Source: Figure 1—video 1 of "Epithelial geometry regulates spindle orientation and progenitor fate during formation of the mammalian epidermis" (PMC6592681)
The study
The authors film living, flat-mounted skin explants from mouse embryos to follow divisions of basal epidermal progenitor cells and the later positions of their daughters. They compare wildtype embryos with embryos mutant for the planar cell polarity gene Vangl2.

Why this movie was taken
It is a wildtype (Vangl2 WT) example, from an explant at embryonic day 14.5. The cells express K14-H2B-GFP, a fluorescent histone that marks nuclei and chromosomes, shown here in greyscale (brighter means more signal). There is one panel, looking face-on at the basal layer of the epidermis; no side view is included. The paper says z-stacks were taken every 10 min; whether each frame is one plane or a projection is not stated. The frames carry no clock, scale bar or labels, and the cell of interest is not marked.

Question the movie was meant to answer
When a basal cell divides in living wildtype skin, how do its chromosomes and daughter nuclei lie relative to the plane of the epidermis?

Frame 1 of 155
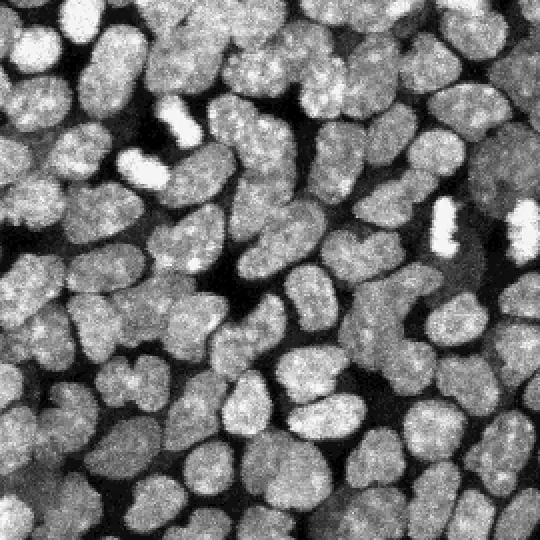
The basal layer of the embryonic epidermis is a sheet of progenitor cells resting on the basement membrane, and every later skin layer descends from it. A progenitor can divide within the plane, which places both daughters in the basal layer, or perpendicular to it, which directs one daughter upward; oblique divisions fall between. In other work, cortical LGN–NuMA turns spindles perpendicular at later stages, but at E14.5 LGN is rarely cortical and is dispensable, and most divisions are planar (PMC6959978). Here K14-H2B-GFP shows only the chromatin, so spindle direction must be inferred from the chromosomes. This wildtype explant provides the reference for Vangl2 mutants, testing how chromosomes and daughter nuclei lie relative to the tissue plane.

At the start the layer is crowded and proliferating. Most cells are in interphase, with oval, mottled nuclei, some overlapping, while a few hold compact, intensely bright chromatin. Two short bars in the close-up face each other across a dark, nucleus-free gap, probably separated sister chromatids in late anaphase, with both sets visible and so a largely planar division. Toward the opposite side, two parallel bars could be another anaphase pair or two edge-on metaphase plates. Two adjacent, similarly bright nuclei elsewhere may be recently born sisters. Whether daughters stay basal cannot be judged from one face-on frame.

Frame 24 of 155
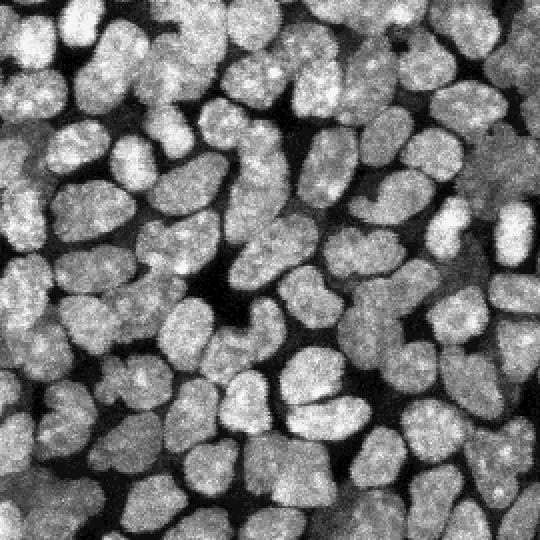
The two dividing cells are leaving mitosis: in each, the sister chromatid sets are decondensing and rebuilding interphase nuclei. In the close-up pair, both H2B-marked bars dim and broaden, and one sister rounds up faster than the other. The pair on the opposite side follows slightly behind, and neither of its bars splits, so these were almost certainly anaphase sisters rather than two metaphase plates. Falling CDK1 activity, histone dephosphorylation and envelope reassembly probably drive this.

Within each pair the sisters draw closer, by about 15% in the close-up and 20% in the other, and they pivot, so that roughly parallel bars come to lie at an angle. Spindle disassembly and respreading after cytokinesis would explain both, though no membrane marker shows the cleavage. Their sideways separation supports planar divisions, but a shallow tilt could still hide depth differences. Neighbouring interphase nuclei shift and deform only modestly. The field changes only at every sixth frame, so if each change is one 10-min z-stack, this exit has taken about 40 min so far. That is an ordinary pace: telophase lasted up to about 2 h in living adult mouse skin (PMC5033459).

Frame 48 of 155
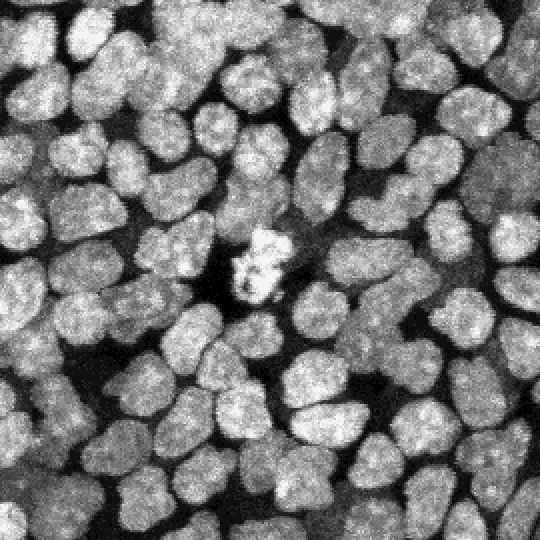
A basal progenitor near the middle of the sheet has entered mitosis, condensing its chromosomes for segregation. Its long oval interphase nucleus first swells and rounds, and around frame 36 the H2B signal resolves into coarse clumps, as in prophase. By now the chromatin is a compact, very bright, irregular mass with a dark hollow and small pieces at its edge. This suggests prometaphase, with the envelope probably broken down and spindle microtubules beginning to capture chromosomes. CDK1–cyclin B and condensins presumably drive this. With no flat plate yet, the division axis cannot be read. The nucleus was clearly elongated within the sheet before it rounded, and if that reflected the cell's own long axis it may bias the spindle, but cell outlines are unlabelled.

The two earlier sister pairs have dimmed and expanded into near-interphase nuclei, each pair still side by side, consistent with planar divisions. If each new image is 10 min after the last, clumping to prometaphase took about 20 min, an ordinary pace for mitotic entry.

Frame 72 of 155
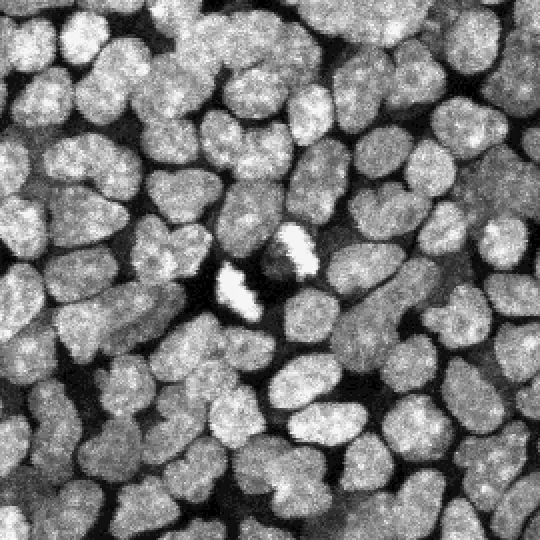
The central progenitor has carried its chromosomes through metaphase and into anaphase, along an axis lying largely in the epidermal plane. The prometaphase mass flattens into a broad, ragged plate that stays edge-on, so the spindle running across it must be close to horizontal; a perpendicular spindle would turn the plate face-on and stack the sister sets, as in the study's mutant example with a side view. While waiting, the plate turns steadily within the sheet by nearly 20°. The sisters then part along a direction within a few degrees of the long axis the nucleus had before mitosis. Cortical pulling guided by cell shape or neighbour contacts could do this; LGN itself is reported as dispensable for orientation at this age (PMC6959978).

The plate is present in three successive images, about 20–40 min if these are 10 min apart, then has split by the next, fitting a checkpoint-controlled wait followed by APC/C-triggered separase cleavage of cohesin. The two H2B-marked chromatid sets are now parallel, similar in size and brightness, and well separated across the former plate. A dim nucleus overlapping the space between them probably lies at another depth, so a shallow spindle tilt remains possible. Cytokinesis cannot be seen with this marker.

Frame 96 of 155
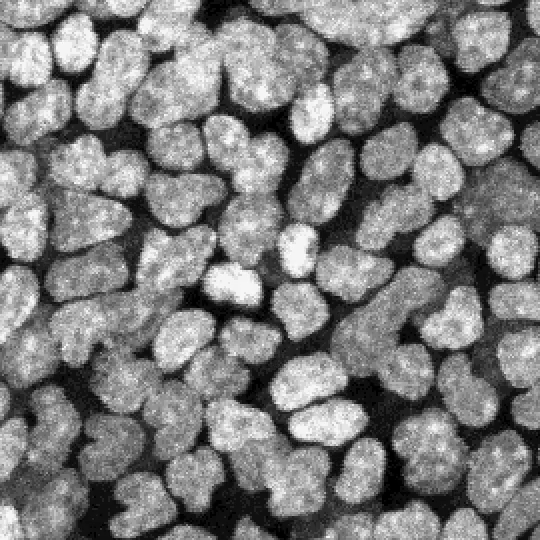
The central progenitor has finished anaphase and is in telophase, with its two chromatin sets beginning to re-form nuclei. The sisters first move about a quarter further apart, as expected if the spindle elongates in anaphase B, then return to roughly their earlier spacing by the current frame. Meanwhile each H2B-marked bar shortens, thickens and loses its ragged edge, though both remain far brighter than interphase nuclei, so decondensation has only begun.

The sisters also turn in opposite directions within the sheet. Once parallel, they now lie almost at right angles, close together at one end and splayed at the other, where a neighbouring nucleus sits. A furrow closing unevenly, or daughters pivoting around a midbody as they respread among neighbours, could cause this; neither is labelled.

Both sisters stay similarly bright and separated sideways, supporting a largely planar division, as do the older pairs still side by side nearby. Their relative depth remains unmeasured, and this matters: in other E14.5 explants nearly half the cells entered telophase obliquely, and most then levelled within an hour (PMC6959978).

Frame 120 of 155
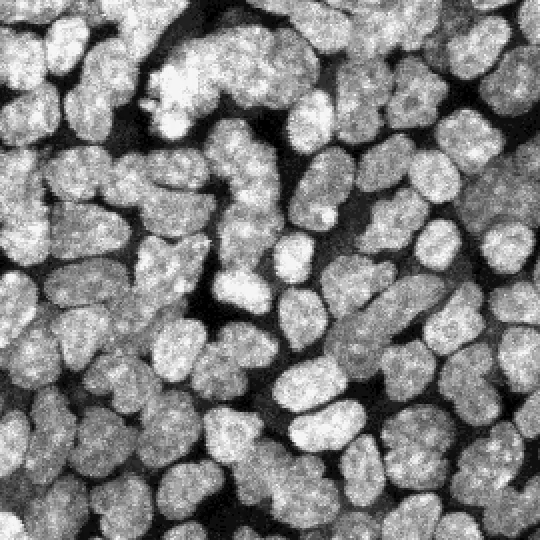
A second basal progenitor, several nuclei away from the central sisters, is entering mitosis. Its large oval nucleus first turns coarsely granular, then contracts into a compact bright block, and by the current frame has become an irregular mass with small pieces projecting from it. That order fits prophase condensation, then envelope breakdown and prometaphase, the pieces probably being chromosomes not yet gathered by the spindle. Apoptotic fragmentation could look similar; a metaphase plate would settle it. A nucleus-free space opens around this chromatin as it condenses, nearly doubling the dark area there. Much of it is probably the cell's own cytoplasm. A neighbouring nucleus, one of the close-up sisters born from an earlier division, flattens at the same moment, as expected if the cell rounds up under actomyosin tension and presses on its neighbours, though cell outlines are unlabelled. Its division axis is not yet readable.

The central sisters continue through telophase: the rounder daughter's H2B signal has begun to dim while the other's has barely changed, so decondensation may be uneven. They draw closer, still splayed nearly at right angles. Both remain in view, as do the older pairs, further supporting planar division without excluding a small depth difference.

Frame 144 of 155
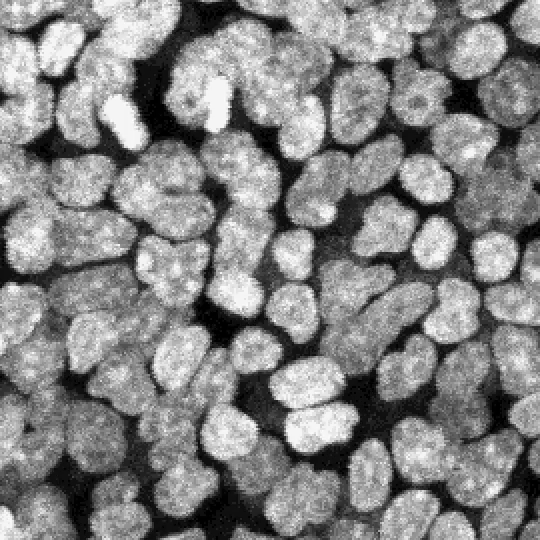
The second progenitor has aligned its chromosomes and entered anaphase, so its earlier fragments were uncongressed chromosomes rather than apoptotic debris. The H2B-marked mass tightens into an edge-on plate, turns ragged, then splits into two sets that move apart across a nucleus-free space. Shortening kinetochore fibres and an elongating spindle probably drive this, after APC/C releases cohesin. The sets have now become smooth, compact bars, similar in size and brightness and already slightly closer at one end.

Their separation runs sideways within the sheet, making this a second largely planar division. One bar overlaps a dimmer interphase nucleus, probably at another depth, so a shallow tilt remains possible.

The central sisters continue toward interphase unevenly: the rounder nucleus has dimmed clearly but is still well above typical interphase brightness, while the other has only begun to dim. Slower decondensation or a different depth could explain the gap, and the brightest signal sits near the display limit, which hides early dimming. They and the older pairs remain side by side, as expected if both daughters stay basal over this period, but their depth is unmeasured.

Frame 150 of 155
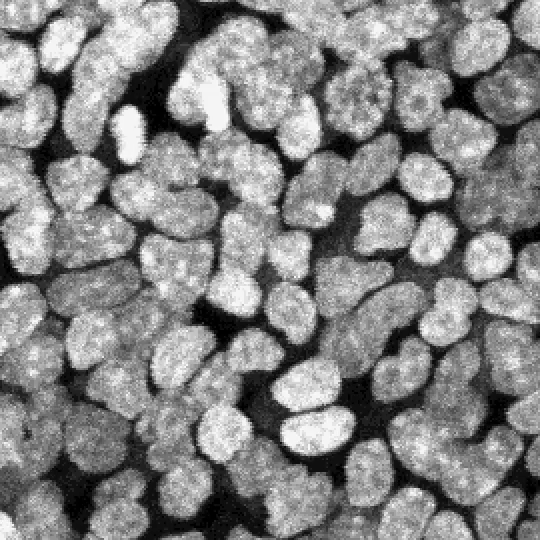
The second progenitor's daughters are moving from late anaphase into telophase: spindle elongation has probably ended, and cytokinesis may be drawing them back together. The two H2B-marked bars lie slightly closer than before, mainly because the one at the open edge moves inward. Both sets also turn, so their earlier V relaxes to nearly parallel. This is a single time step, and the central sisters splayed strongly only later in telophase, so it does not yet show that the two pairs behave differently. They remain short, smooth and intensely bright, so decondensation has barely begun. Their sideways separation still supports a largely planar division, although one overlaps an interphase nucleus and their relative depth is unknown.

A third basal cell, a few nuclei away, is probably entering prophase. Its oval nucleus has rounded, and its H2B signal has broken into coarse clumps separated by dark gaps, as happened before the earlier divisions. It has no plate, so its division axis is unreadable.

The earlier sisters stay in the basal view with smooth, oval nuclei, still rebuilding interphase chromatin.

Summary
Basal progenitors renew the epidermal sheet by dividing, and spindle orientation largely decides whether both daughters start life in that sheet. K14-H2B-GFP reveals only chromatin, so spindle and furrow are inferred. The file holds 26 distinct images, each repeated about six times; at 10 min per image it spans about 4 h. Two cells are in anaphase at frame 1; by frame 48, about 80 min later, their daughters have side-by-side, near-interphase nuclei. A central progenitor shows prophase clumping at frame 36, prometaphase at 48, an edge-on plate in three images (frames 54–71) and anaphase at 72, roughly an hour in all. Its daughters are in telophase by frame 96 and still brighter than interphase nuclei at 150. A second progenitor turns granular at frame 108, is in prometaphase at 120, has separated its chromatids by 138 and begins telophase by 150, when a third cell shows prophase-like clumping. These are ordinary mitotic times, fitting checkpoint-controlled metaphase, then APC/C-triggered separation and slower nuclear rebuilding.

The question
The movie answers it partly. In the two divisions seen from entry to separation, the plate stands edge-on and sister chromatids part sideways within the sheet. Two more cells, already in anaphase at frame 1, leave sisters side by side. All four fit largely planar divisions. The mutant movie of the same study, which has a side view, shows the contrast: there a perpendicular division turns its chromosomes into a face-on rosette and then stacks the sisters, overlapping in plan; no such figure was found here. The central cell is the best evidence. Its sisters also part within a few degrees of its nucleus's earlier long axis. Still, neither spindle tilt nor sister depth can be measured, and at E14.5 oblique telophases can level within an hour (PMC6959978), so some tilt may be missed. Four cells cannot establish how often wildtype cells divide this way, nor the daughters' eventual fate.

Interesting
1. A nucleus-free space opens around the second progenitor as its chromatin condenses (frames 108 to 114), while an adjacent nucleus flattens, so mitotic rounding probably makes much of the space. The central cell, by contrast, bordered a gap from frame 1. Whether room or cell shape favours planar spindles is speculative. Imaging membranes in 3D, then changing crowding by stretch or compression, would test this.

2. The central sisters lose brightness unequally: the rounder one starts dimming by about frame 120, the other only around 144, and both still exceed typical interphase nuclei at 150. This could mean uneven decondensation or different depth. I am fairly sure of the difference, though display saturation limits its size, and unsure of its cause. Integrated H2B signal and nuclear volume from z-stacks, with an envelope marker, would separate these.

3. Sisters pivot after separating: the central pair goes from parallel to nearly right angles (frames 72 to 96), and both early pairs also turn out of parallel. The second pair is too young at the end to compare. Uneven furrowing or neighbour adhesion could steer them. The turning is clear, the mechanism a guess. Imaging membranes and myosin, with midbody ablation, would test it.

